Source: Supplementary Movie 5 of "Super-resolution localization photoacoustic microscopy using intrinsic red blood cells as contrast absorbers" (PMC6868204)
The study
The authors built a fast photoacoustic microscope with a galvanometer scanner whose mirror works in water. A 532-nm pulsed laser is absorbed by red blood cells, which emit ultrasound that is detected; no contrast agent is added. They use it to image small blood vessels in living mice and humans, and test a localization method.

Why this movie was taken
It illustrates the localization method in the ear of a living, anaesthetised normal female Balb/c mouse. The same area was imaged 60 times at 2.5 volumes per second (24 s in total). Volumes were aligned, local maxima of the photoacoustic signal were found in each, and their positions were superimposed. Single panel: a 2D maximum amplitude projection, black through red to yellow-white; the exact meaning of the colour scale is not stated. The printed counter, "# of frames", runs from 1 to 60 and appears to give the number of volumes included so far. Imaged area 1.5 × 1 mm according to the paper; the movie may be cropped, and no scale bar is visible.

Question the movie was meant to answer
How does the map of localized points change as more volumes are included?

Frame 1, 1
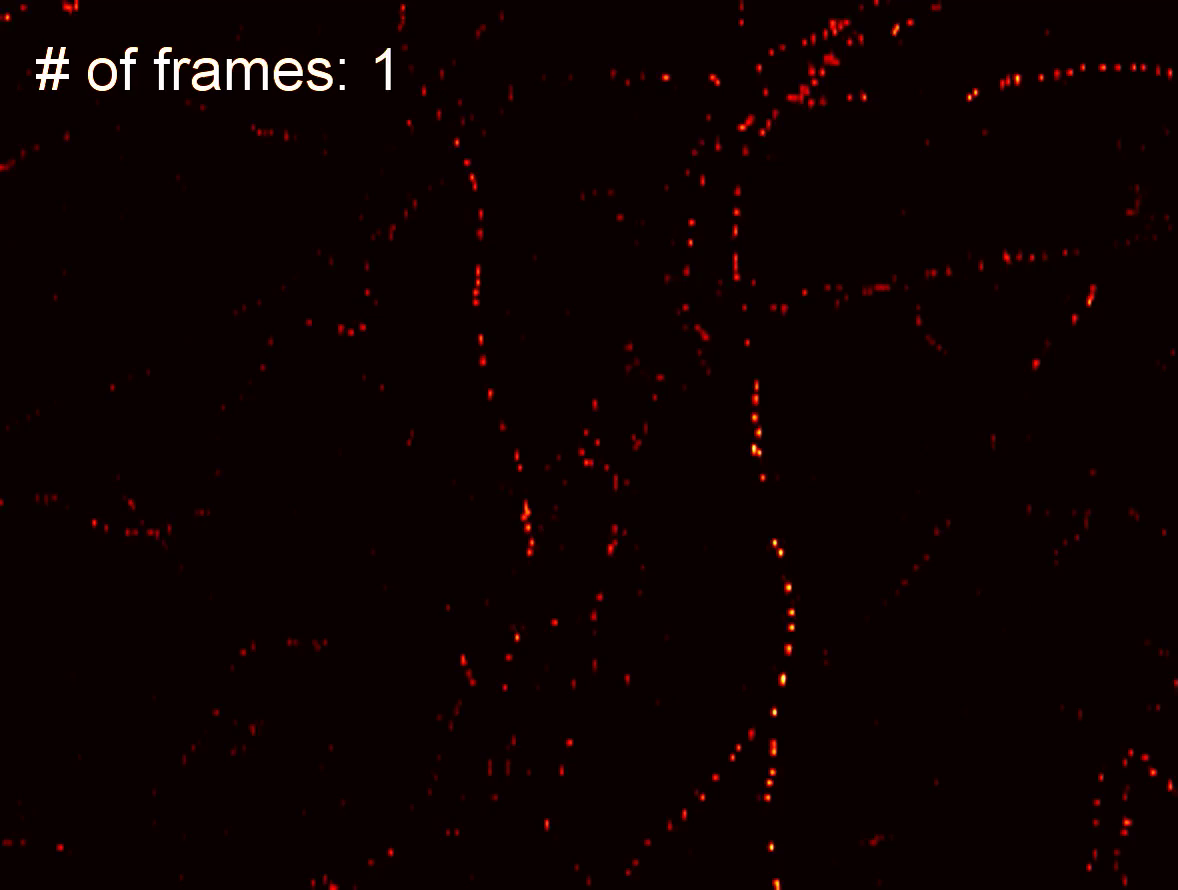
The mouse ear is a thin sheet of skin and cartilage fed by arterioles, which branch into capillaries and drain into venules. Haemoglobin in the red cells absorbs the 532-nm pulses, so the blood supplies its own contrast, while plasma and vessel walls stay nearly silent. In capillaries generally, red cells squeeze through roughly in single file, separated by plasma gaps that vary from moment to moment. The experiment exploits this: as flow rearranges the red cells between volumes 0.4 s apart, the signal peaks should land at new places inside the same vessels, and their summed positions should trace the lumens.

With one volume included, the network is sampled only sparsely. Localized peaks line up like beads along a long, gently winding vessel, along a side branch meeting it and along a transverse branch, so these paths contained red cells when scanned. Fainter, scattered points between them probably belong to finer or deeper capillaries, though some may be noise. The blanks along a vessel need not mean stopped flow, since only local maxima are kept; nor is each point necessarily one red cell, because neighbouring cells can merge into one peak. Flow direction, speed and arterial or venous identity cannot be read from this single map.

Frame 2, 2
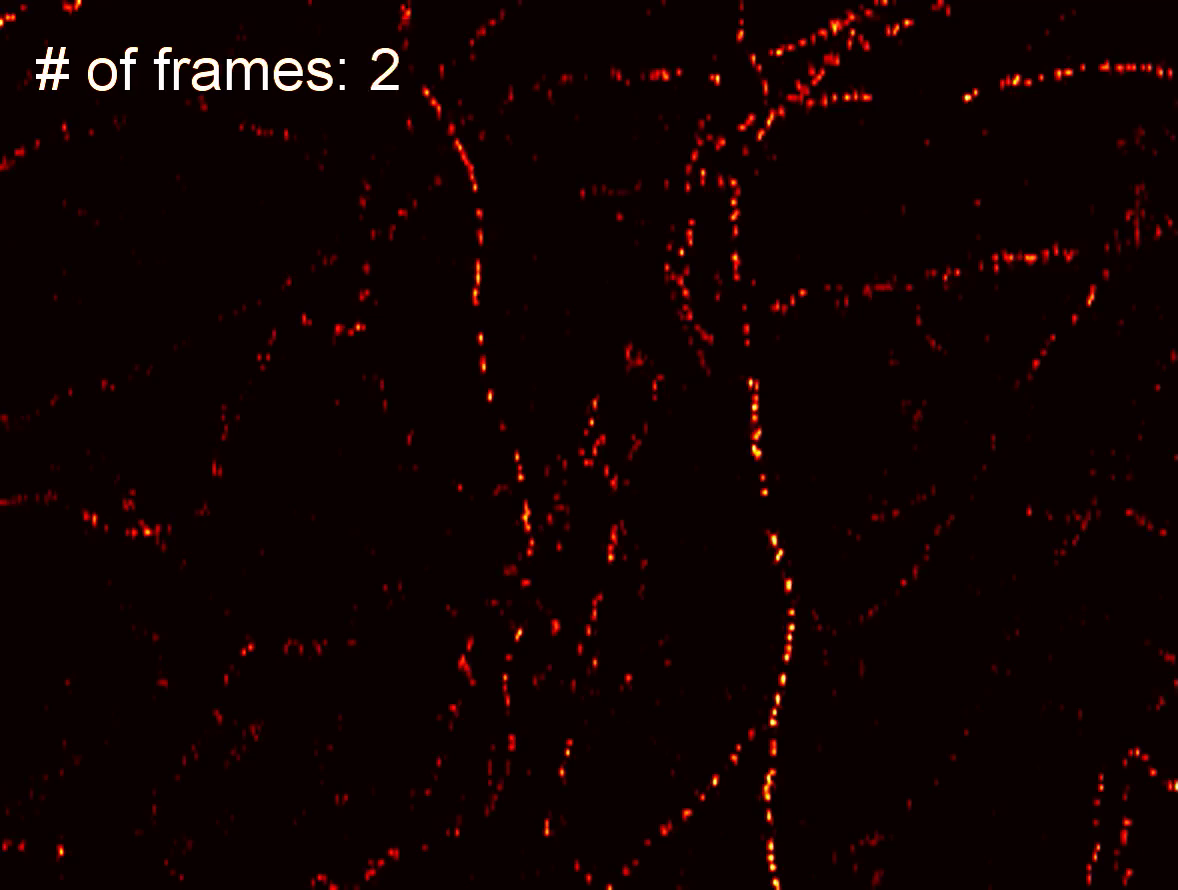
Red cells in the ear kept moving through fixed vessels, so the second volume, nominally 0.4 s later, caught haemoglobin at new places along the same paths. New peaks fall mostly in line with the old ones: the lower part of the long winding vessel and its oblique side branch are now more closely beaded, and a faint transverse chain has lengthened. Noise would scatter rather than line up like this, so many of the dim points noted earlier probably do mark capillaries.

Filling is uneven. Midway along the other long vessel several gaps stay blank; some beads there have brightened while others keep exactly their old brightness. A change of display scale would have altered them all, so red cells probably gave stronger peaks at nearly the same positions. A stronger peak still need not mean more blood in the vessel.

The vessels themselves have not grown, because earlier points are retained. In capillaries generally, red cells travel tens to hundreds of micrometres in 0.4 s, so neighbouring beads cannot be matched as one moving cell.

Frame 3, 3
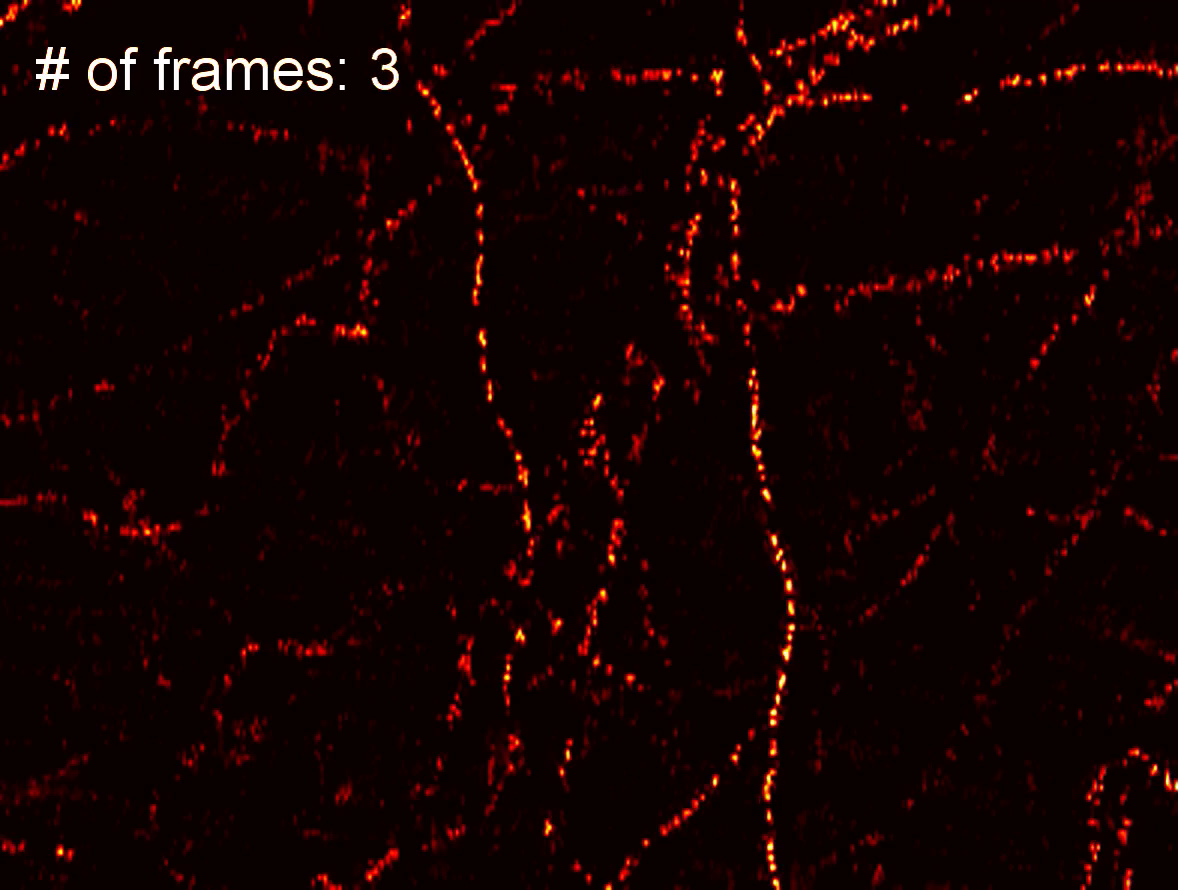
Red cells kept redistributing through the same vessels, and the third volume caught haemoglobin in several stretches that had been blank. Both long vessels are now more continuous in their middle and lower parts, so those gaps were undersampled lumen rather than interruptions in flow. A short chain now leads into the lower part of one long vessel, probably a fine side branch whose sparse red cells had given few peaks. The narrow hairpin loop at the edge of the field is also more completely traced on both limbs.

The upper stretch of that same long vessel has gained a few beads but keeps several of its gaps. Slow or stationary red cells could leave such gaps, but so could peak positions set by the scanning grid or by too few volumes.

A faint haze of unaligned points has also appeared between vessels, almost all of it in this single volume. Most earlier beads keep their brightness, so the haze was not uncovered by a display change. My earlier reading of dim points as capillaries holds only where they form chains; this haze is probably mostly noise or very weak peaks picked up in this volume.

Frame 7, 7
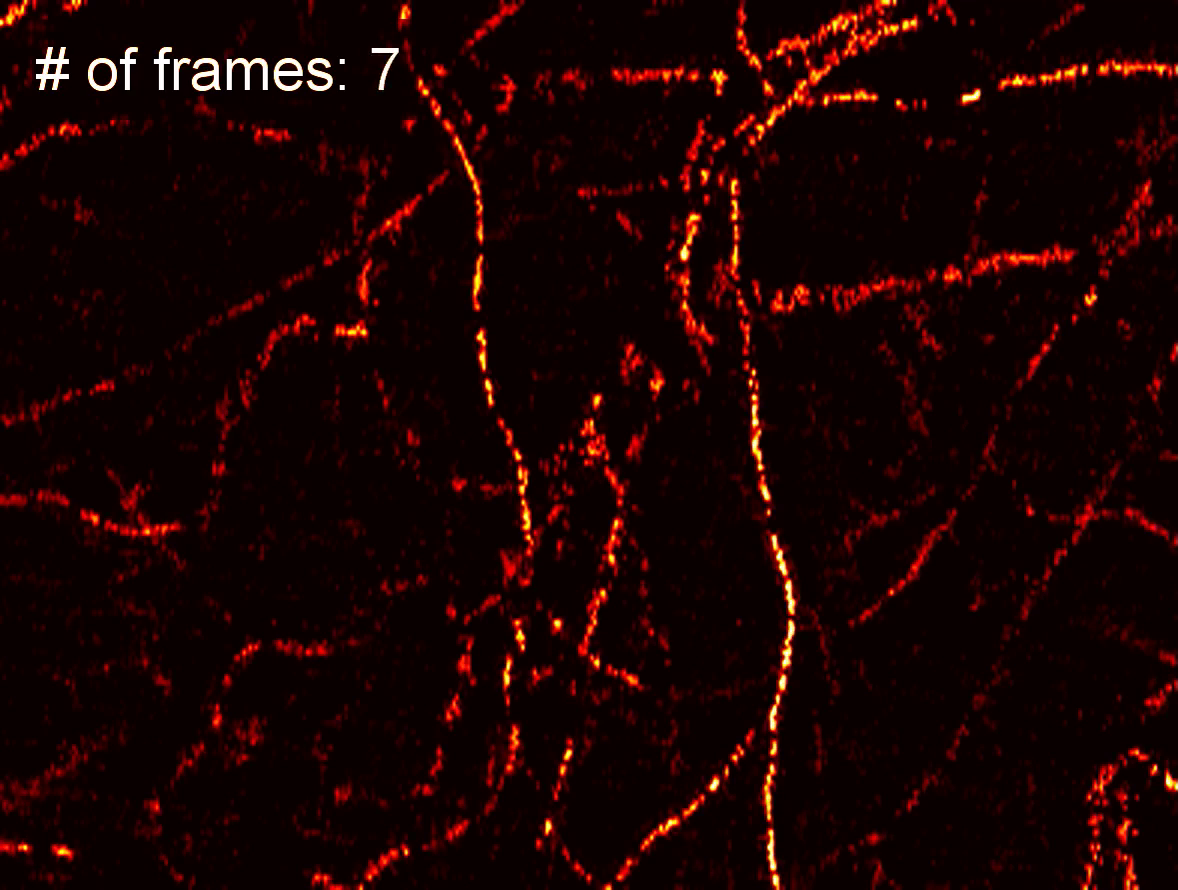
Red cells kept streaming through many of the fine vessels, and over about 1.6 s their changing positions turned sparse chains into nearly continuous paths. The gain is clearest in the dimmer capillaries: the straight oblique vessel running from the upper part of one long vessel toward the field edge is now traceable for most of its length, as is the oblique one on the opposite side. Each probably carries few red cells at any instant, so it needed several volumes to show itself. The unaligned haze has risen in about the same proportion as the vessels, though from a far lower level. Its growth therefore does not tell noise from weak peaks; its lack of alignment is what still favours noise.

The two long vessels remain narrow lines, whereas peaks in the transverse branch spread across a band about twice as wide. That branch probably has a wider lumen holding cells side by side, though alignment jitter could contribute.

Some gaps persist, notably in the uppermost transverse vessel and the lower part of one long vessel. Both have already narrowed from volume 3, so seven volumes are too few to say whether what remains is undersampled lumen, locally weak signal or a depth change.

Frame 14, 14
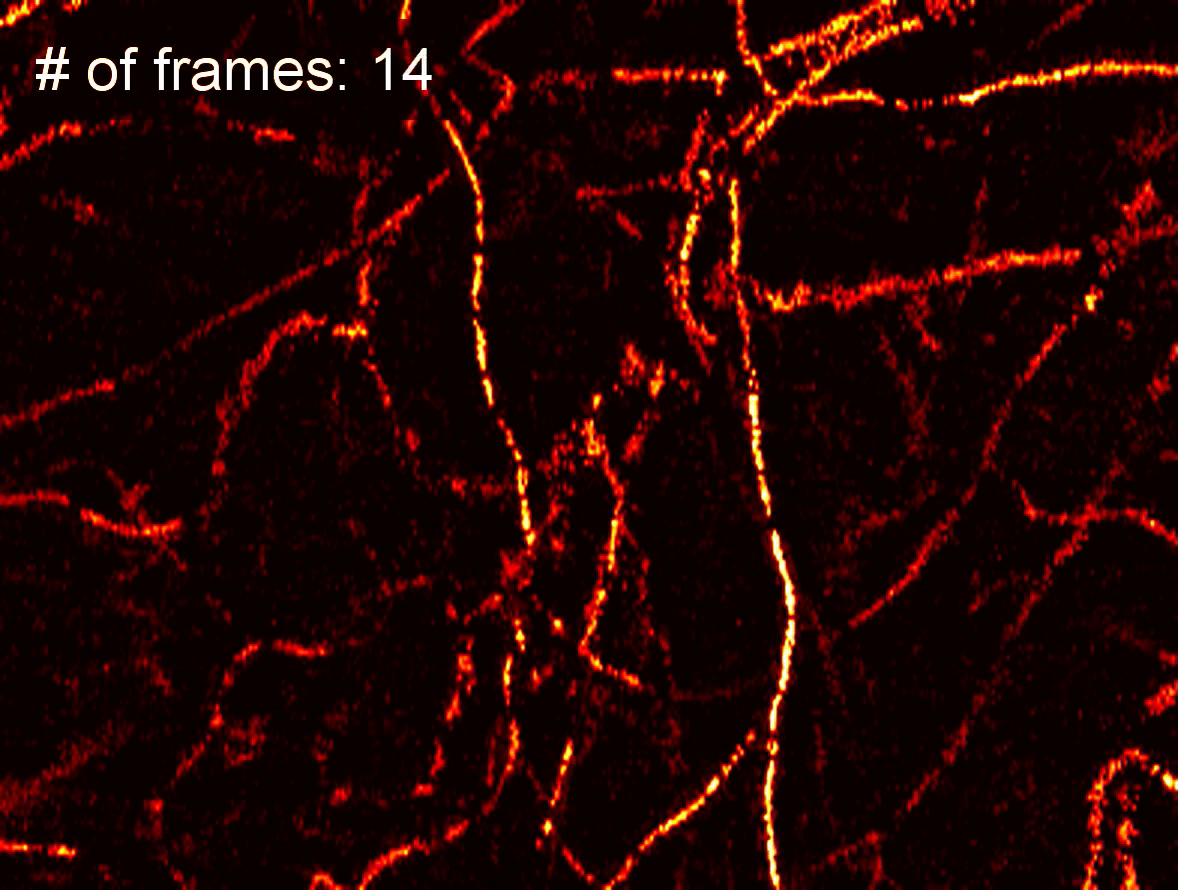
Red cells went on passing through the same fixed capillaries, and about 2.8 s more sampling mostly joined up known paths rather than revealing many new ones. The clearest gain is a thin curved capillary below the kinked side branch: its scattered beads now form a dotted arc reaching the nearer long vessel, probably a sparsely filled connection, although a 2D projection cannot exclude crossing at another depth. The long oblique capillary and the hairpin's outer limb are also more continuous.

The gap in the uppermost transverse vessel has mostly filled, so it was undersampled lumen rather than a true break; occasional red-cell passage or weak signal could explain the delay. Breaks in the lower part of one long vessel persist.

The transverse branch is denser but still a band, while the long vessels remain narrow. Uniform alignment jitter would blur all of them, so a wider lumen is more likely, though local tissue motion remains possible.

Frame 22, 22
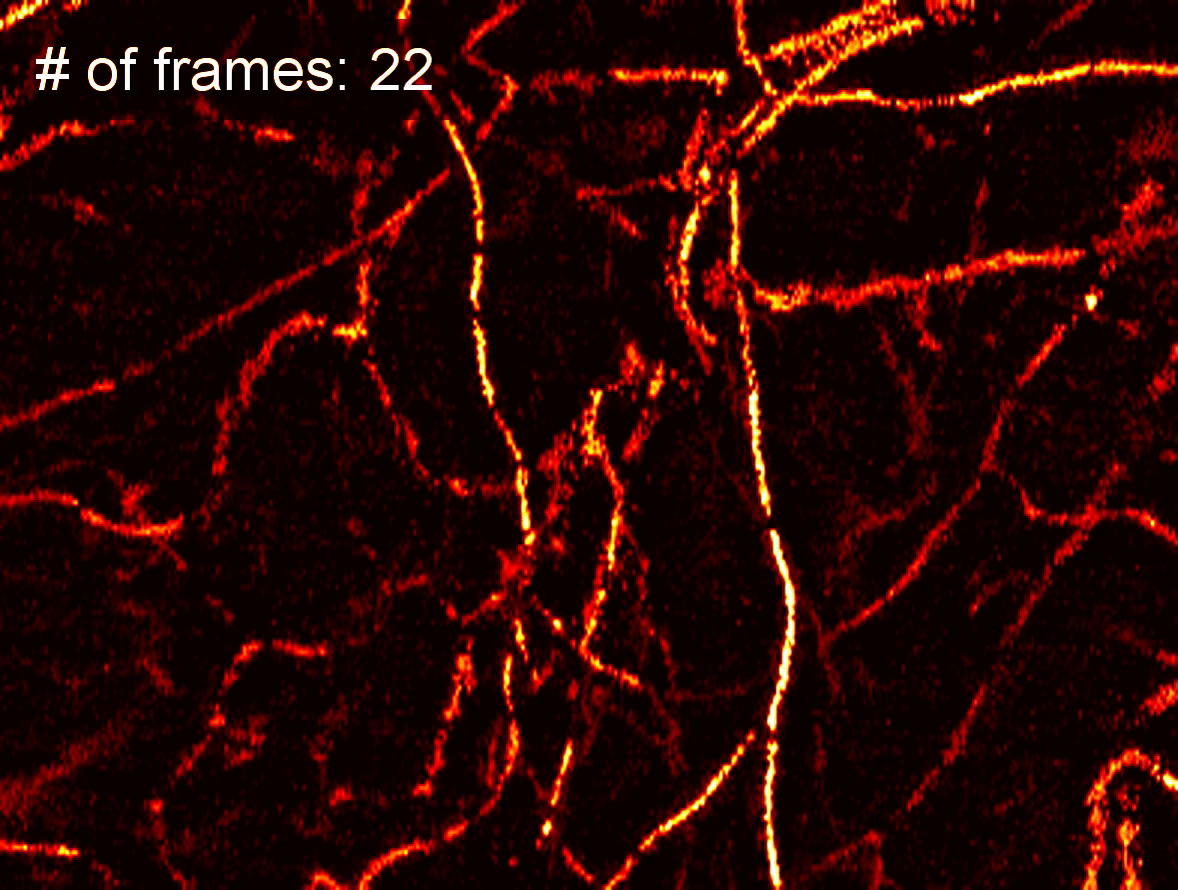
Red cells kept passing, probably intermittently, along thinly filled capillaries, so about 3.2 s more sampling turned several dotted paths into connected ones. The curved capillary below the kinked side branch is now almost unbroken up to the nearer long vessel. Below that, isolated beads have joined into a short oblique link toward the kink of the neighbouring vessel. On the opposite side, the oblique capillary now meets a short curved branch, and its lower end reaches a faint path beside the other long vessel. These look like junctions of a capillary mesh, though crossings at different depths would project the same way.

The uppermost transverse gap has closed, which confirms undersampling there; the break low in one long vessel remains only dimly marked.

One spot on the oblique capillary, bright since the first volume, has reached the top of the brightness scale and spread slightly. Haemoglobin gave an especially strong peak there, perhaps because the vessel turns in depth, crosses another or briefly held a cell; the map cannot tell which, nor how often peaks fell there. The main layout is unchanged.

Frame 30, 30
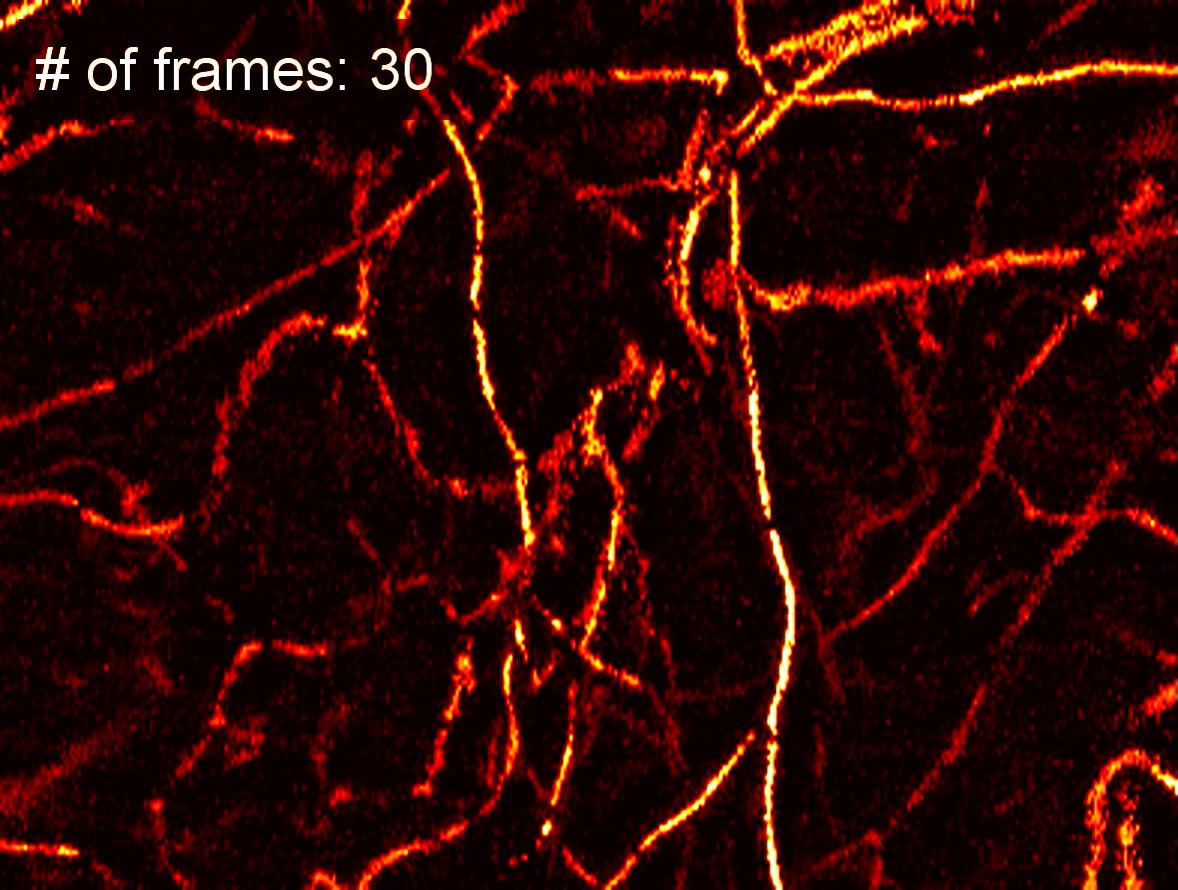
Red cells evidently reached a stretch of capillary that had stayed nearly blank, while the better-supplied vessels kept being resampled along paths already mapped. Below the kinked vessel beside the nearer long vessel, that stretch filled mostly within volumes 23 to 28, about 2 s, and a previously isolated lower segment now runs up toward the kink. Its peaks are strong and came close together in time, which fits a group of red cells entering better than slow build-up of a weak signal; that remains an inference, because volumes 25 and 26 also gave extra peaks elsewhere.

Farther out, a lone faint patch has lengthened into a short oblique chain pointing at a dim branch point, and a thin arc has become clearer above the curved vessel near the field edge. These probably carry occasional red cells, although weak signal from deeper capillaries would also accumulate slowly.

The break low in the nearer long vessel stays dim through 30 volumes. A depth change or locally weak signal is likely, but the stretch that has only now filled shows that a long blank need not be permanent. The bright spot on the oblique capillary now extends slightly along the vessel, which weakly argues against a red cell held fixed there.

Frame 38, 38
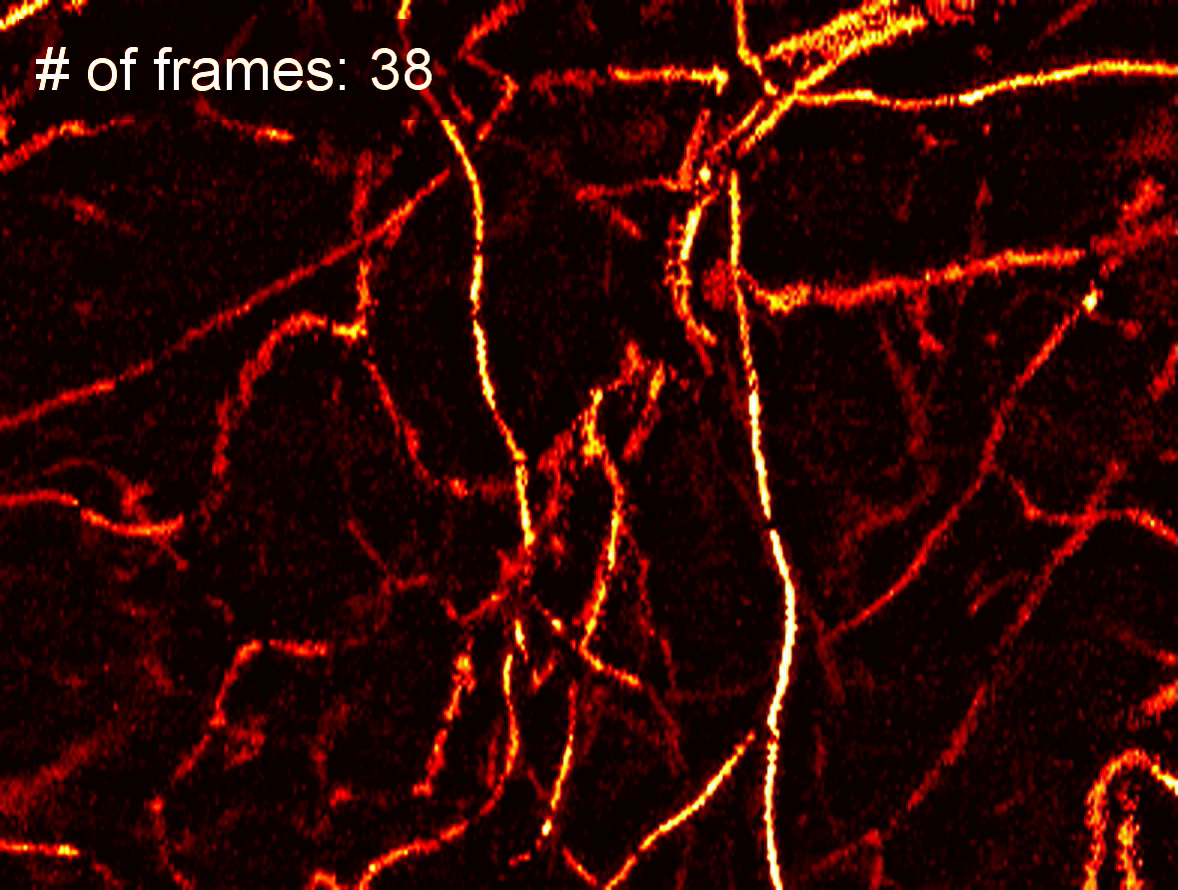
Red cells mostly retraced paths already mapped, so 3.2 s more sampling revealed no clearly new vessel. Most routes that were detectably perfused during the recording have probably now been sampled.

Small gains remain where peaks were sparse. Beads near the lower tip of the segment below the kinked vessel have joined into a short tail, and the short oblique segment beside that vessel's upper bend is more continuous. Next to the farther long vessel, the paired lines of the short curved vessel are now bridged by rung-like peaks. These rungs are more likely repeated positions within one broader lumen, or a scanning or alignment effect, than true cross-capillaries.

The break low in the nearer long vessel persists, as does a sharp notch midway along the farther one, although brightly mapped lumen flanks it; neither need mean interrupted flow. Because old points are retained, this stable map cannot show whether any vessel slowed or narrowed meanwhile.

